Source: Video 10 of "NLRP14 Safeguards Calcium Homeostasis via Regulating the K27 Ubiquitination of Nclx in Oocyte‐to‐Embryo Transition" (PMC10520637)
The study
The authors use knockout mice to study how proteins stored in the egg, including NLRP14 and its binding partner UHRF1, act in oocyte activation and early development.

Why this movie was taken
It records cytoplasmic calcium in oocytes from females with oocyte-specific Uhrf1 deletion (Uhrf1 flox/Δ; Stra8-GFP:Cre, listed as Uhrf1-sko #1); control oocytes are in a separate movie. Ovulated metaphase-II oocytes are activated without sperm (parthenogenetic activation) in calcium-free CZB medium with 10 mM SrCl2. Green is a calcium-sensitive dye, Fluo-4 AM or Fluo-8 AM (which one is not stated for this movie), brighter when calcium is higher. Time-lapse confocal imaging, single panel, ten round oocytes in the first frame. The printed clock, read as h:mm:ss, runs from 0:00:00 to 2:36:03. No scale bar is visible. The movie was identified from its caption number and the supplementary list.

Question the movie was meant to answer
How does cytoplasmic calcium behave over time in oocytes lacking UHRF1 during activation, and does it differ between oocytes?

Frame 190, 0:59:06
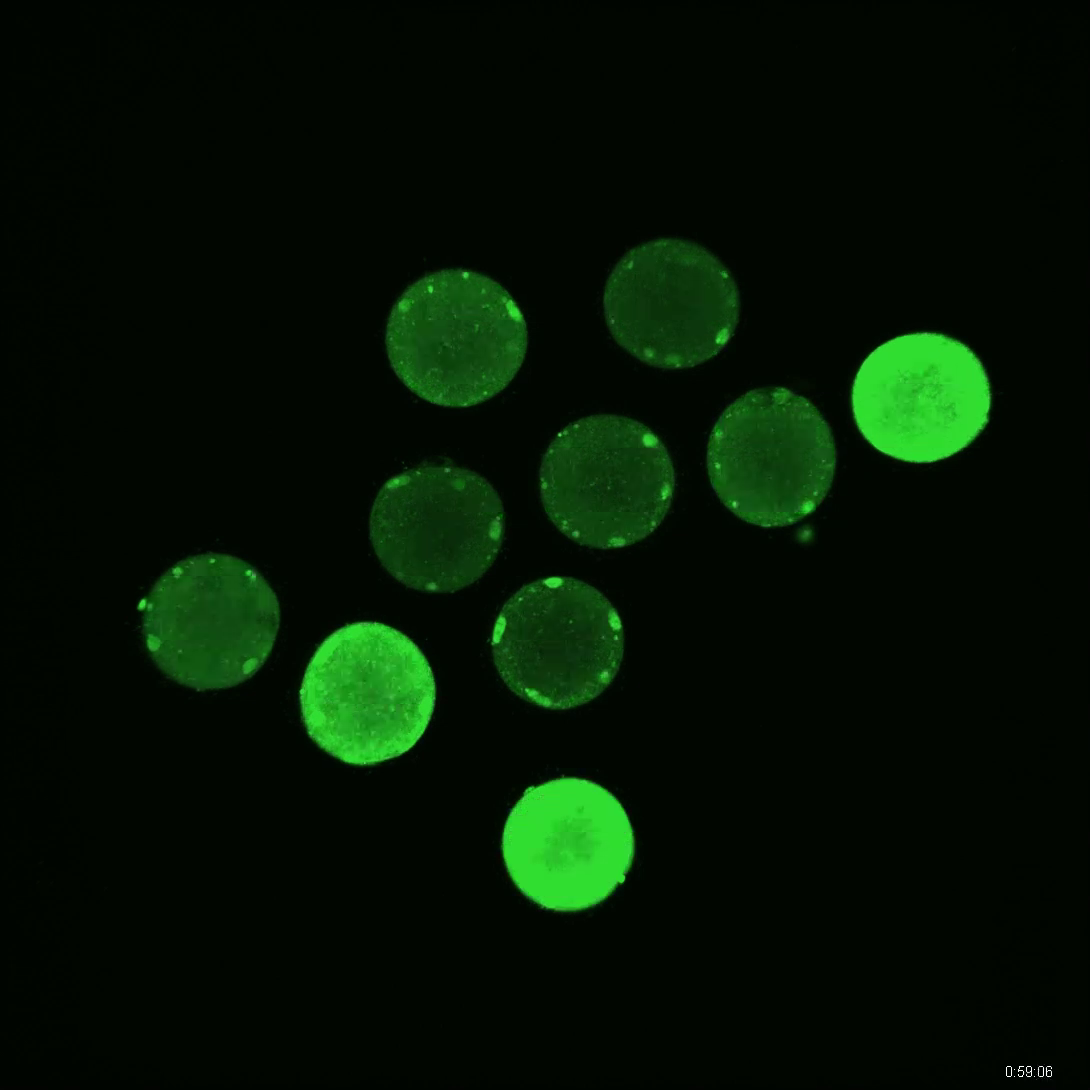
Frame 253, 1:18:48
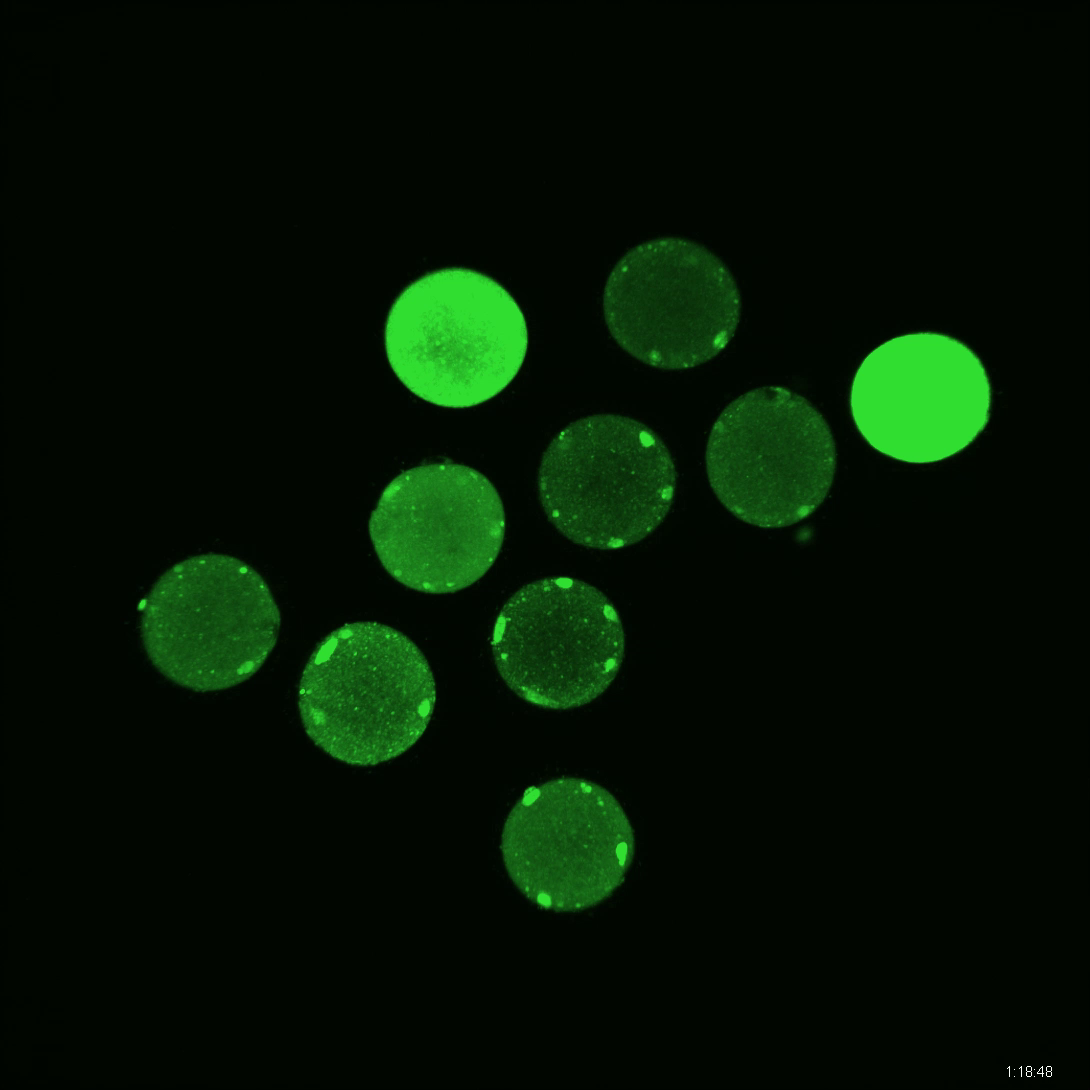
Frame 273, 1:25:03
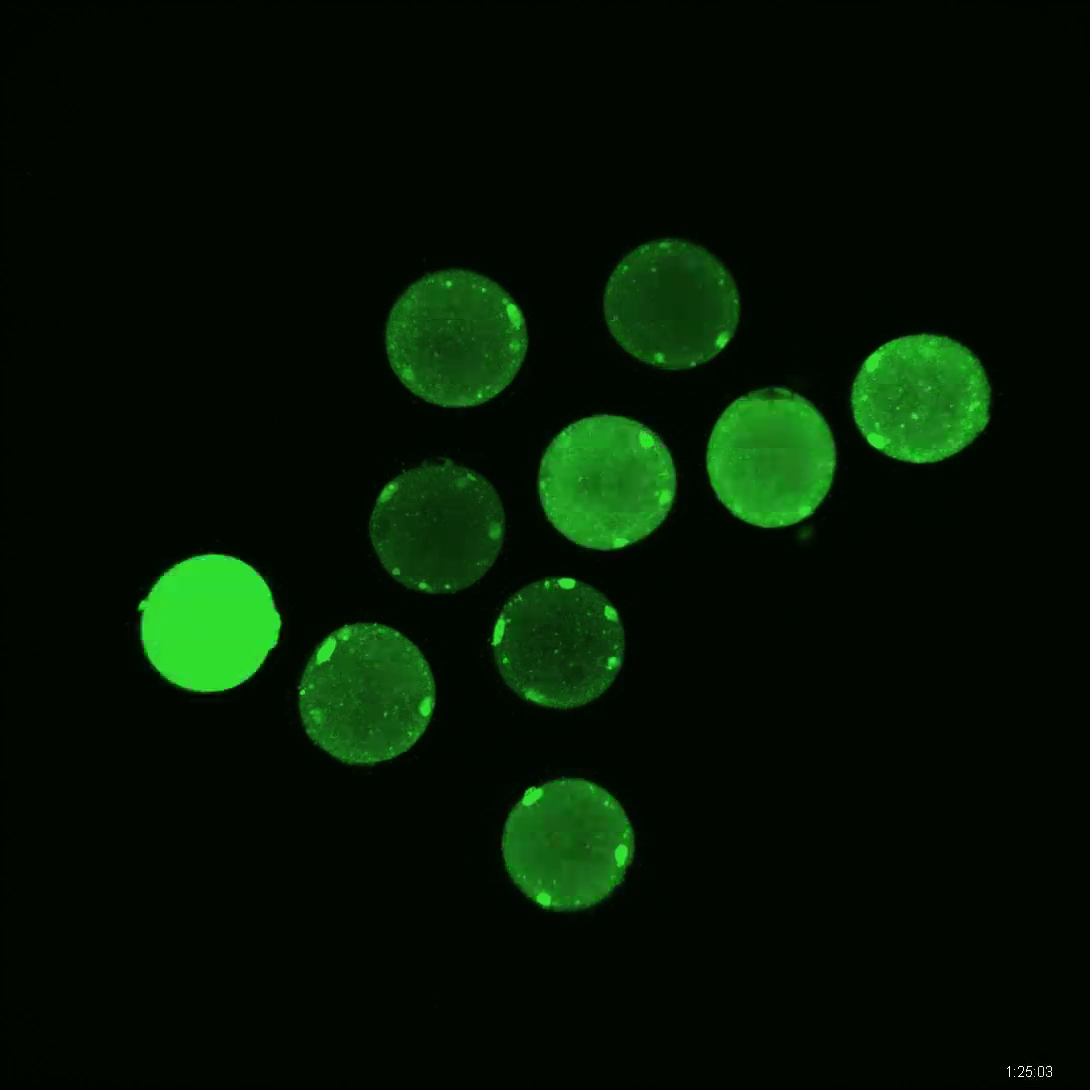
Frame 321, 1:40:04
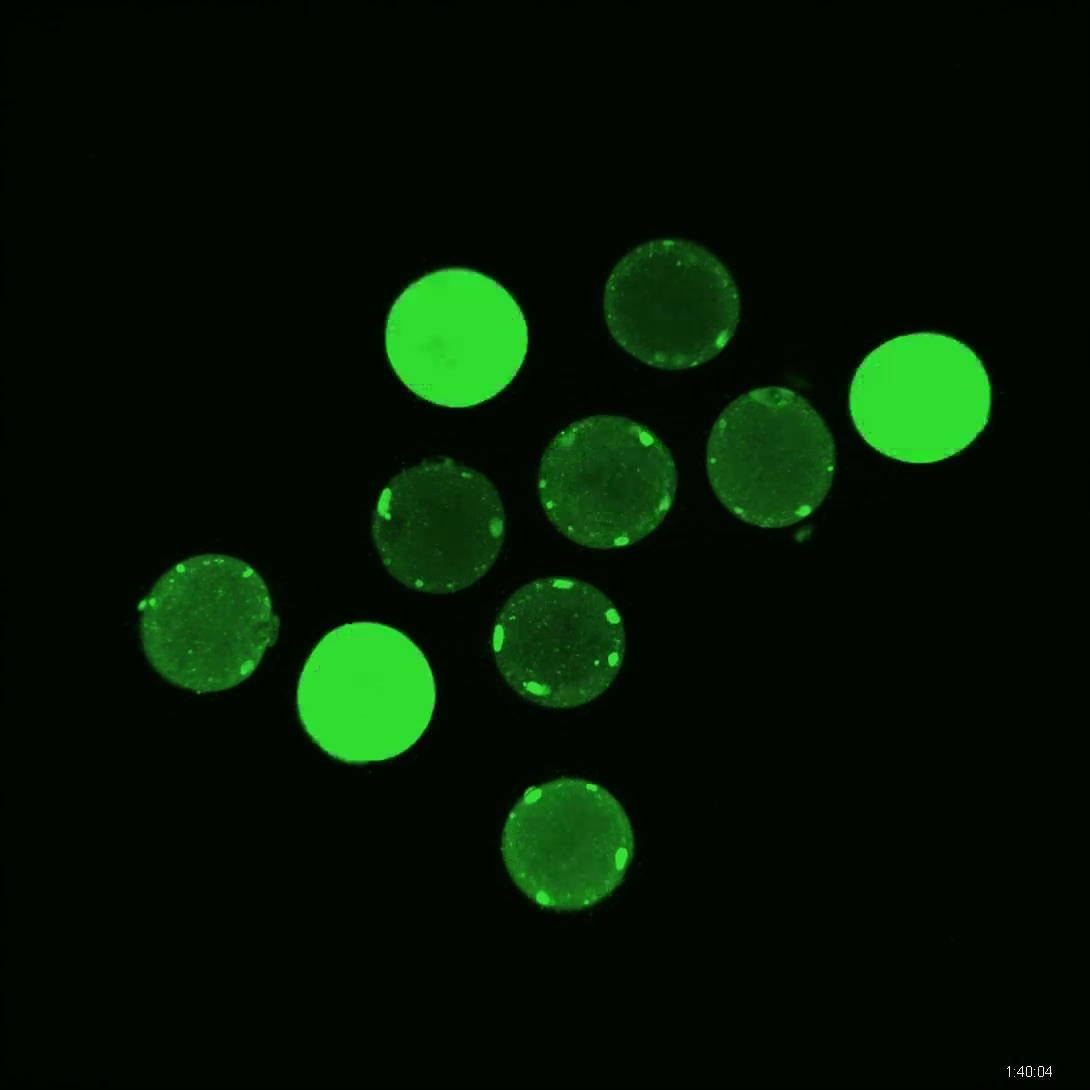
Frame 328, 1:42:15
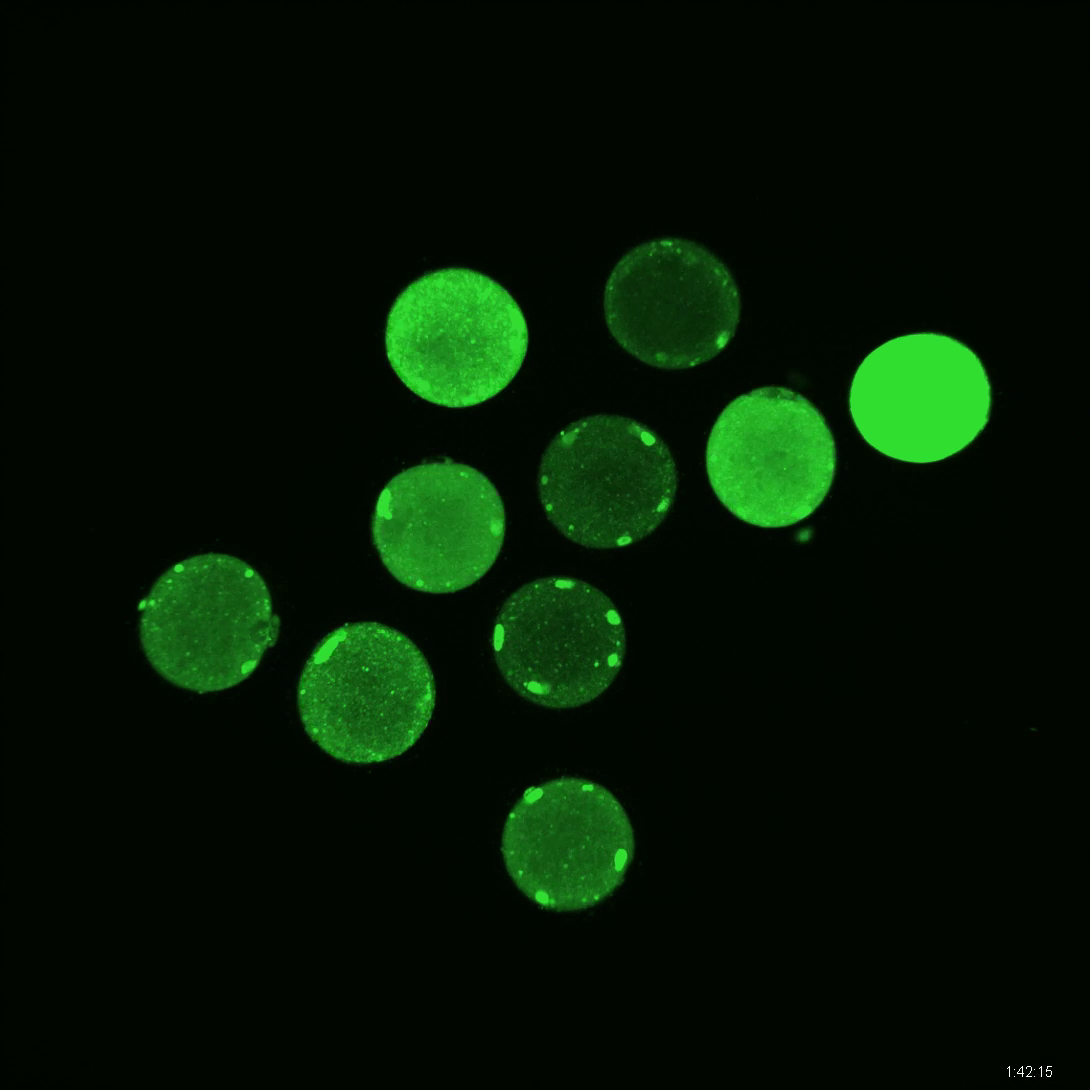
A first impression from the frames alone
Two strongly discharging eggs start with the same interval, but the egg forming a polar-body-like knob slows much faster. Seen: from onsets in the notes, the leftmost egg's large discharges (0:59:25, 1:10:41, 1:25:03, 1:43:12, 2:05:24, 2:32:18) are about 11.3, 14.4, 18.2, 22.2 and 26.9 min apart, each gap about 1.2-1.3 times the last. The lowest egg starts from a similar gap (0:58:10 to 1:09:26, about 11.3 min) but then goes only to about 12.8, 13.5, 14.4, 15.3 and 17.3 min. Both saturate, so apparent peak size does not explain the divergence. Known: in fertilized mouse eggs calcium oscillations depend on cell-cycle state and decline as the egg leaves meiosis. Inference: the leftmost egg may slow because it is progressing out of meiosis, so its interval lengthening may report falling IP3-receptor sensitivity as well as slower strontium refilling. This is a comparison of one egg with another.

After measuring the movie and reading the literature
Knob-forming egg slows faster; link remains unproven
In one dish of activated mouse eggs lacking UHRF1, the egg that forms a polar-body-like knob does space out its calcium spikes faster than one neighbour, but across 25 scored eggs in three movies visible knobs did not significantly predict slowing, and with only four clear knob eggs among the knockouts a real link cannot be ruled in or out.

Eggs activated in strontium fire repeated calcium spikes. The first reader saw the leftmost egg space out its spikes much faster than the lowest egg, and suggested that this egg, which forms a knob like a second polar body, slows because it is leaving meiosis.

The deciding tests cannot be run here: no DNA or spindle marker, one confocal plane, and no eggs held at metaphase II. The cause is therefore untested.

The comparison itself is real, for one pair. The leftmost egg's intervals were 11.3, 14.4, 18.1, 22.2 and 26.9 min; the lowest egg's 11.3, 12.8, 13.4, 14.4, 15.3 and 17.5 min. Onsets are sharp, so saturated peaks do not matter. The eggs ran nearly alike until about 70 min, and the leftmost outline begins to bulge at about 61-71 min.

Beyond the pair the picture is mixed. Knob class and interval growth are not significantly related in this movie (rho 0.03, n=10), across 25 eggs in three movies (rho 0.15, p=0.48), or in 17 knockout eggs after 57 min (rho 0.18, p=0.49). In this dish 2 of 8 eggs without a new visible knob slow at least as steeply over their whole series, and all 4 scoreable control eggs without a visible knob slow steeply.

Other measurements lean the reader's way. After 57 min, 3 of 4 clear knob eggs among the knockouts slow faster than 8 of 9 no-knob eggs, and the fourth is lowered by a single short last gap. Video 11 trends in the same direction without significance. An egg with no visible knob may hide one out of plane. I put ordinary variation between eggs at about 55% and meiotic exit at about 30%.

A broader contrast is clearer. After 57 min, 17 of 17 scored knockout eggs fire 4-11 spikes; 8 of 9 spiking control eggs fire 0-2 and one fires 5. That one control egg resembles the leftmost egg interval for interval, and it too forms a protrusion. There is a single control dish, so this is not a demonstrated genotype effect.

The paper reports sustained high calcium in knockouts; Fig. 6D shows widening control gaps, but section 2.5 does not discuss intervals or polar bodies. Its knockout traces appear to be long-plateau eggs from Video 11, unlike 9 of 10 eggs here.

The nearest paper I opened, PMC8601230, scores the strontium rhythm egg by egg in wild type. What is new is only this tabulation. Observation confirmed; meaning undecided; interest low.

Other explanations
A. Progress out of meiosis slows the spikes (the reader's view), about 30%. For: the evidence listed as against above. Against: no significant association; steep slowing in eggs with no visible knob. Weakness of that test: one plane misses polar bodies, so 'no visible knob' does not mean metaphase II. The specific mechanism, falling IP3-receptor sensitivity, is wholly untested.
B. Severity of the UHRF1-loss defect sets the slowing, about 10% as cause of this pair. For: control growth median 1.80 (8 eggs) versus 1.14 (17 knockout eggs); longer early transients go with slower slowing over 25 eggs (rho -0.57, p=0.003). Against: within knockouts rho is only -0.36 (p=0.16), within this movie -0.36 (p=0.31); one control dish, so dish is not separated from genotype and eggs are not independent replicates. The lowest and leftmost eggs do differ this way (longest early transient 12.8 versus 2.5 min by my detector; the leftmost's second transient lasts about 8 min).
C. Dye or strontium loading, or photodamage, about 5%; not measurable here.
D. Detection or display artefact, under 1%; onsets are unmistakable.

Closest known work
Nearest opened: PMC8601230 (by keyword), strontium activation of mouse eggs in 10 mM SrCl2/CZB with per-egg first-transient length, persistence and frequency. Same: the strontium rhythm, scored egg by egg. Differs: wild type; the passages read give no per-egg slowing rate or relation to polar body.
Others opened by keyword: PMC4058113, second polar body about 1 h after oscillations start and MAPK fall at about 2 h, which fits the knob time here; PMC10723796, fertilisation oscillations promote progression to interphase, and its reference list names Jellerette 2004 on cell-cycle-coupled oscillations and IP3R1 (not read); PMC7846092, low ATP reduces strontium oscillations; PMC10741559, cell-cycle kinases can modulate the IP3 receptor; PMC10209520, Uhrf1-knockout oocytes, no calcium traces in the passages returned.
Left as new: only a per-egg tabulation of slowing in these movies. Cell-cycle control of fertilisation oscillations is established knowledge.

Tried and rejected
Knob versus slowing by growth, by slope and in a late window: none significant, but power is low (4 clear knob and 9 no-knob knockout eggs, 4 ambiguous). Early-transient length as predictor: significant only with control eggs pooled. My earlier wording that the interpretation was 'not supported' was too strong given the late-window knob counts; changed to 'cannot tell'. Limits: knob classes set unblinded by one observer from one plane; outline kymographs failed on egg (267,400), classed by montage; some growth values, above all in controls, rest on two or three intervals, and only 1 of 9 control eggs has a late-window growth value because the others nearly stop; results change with the window chosen.

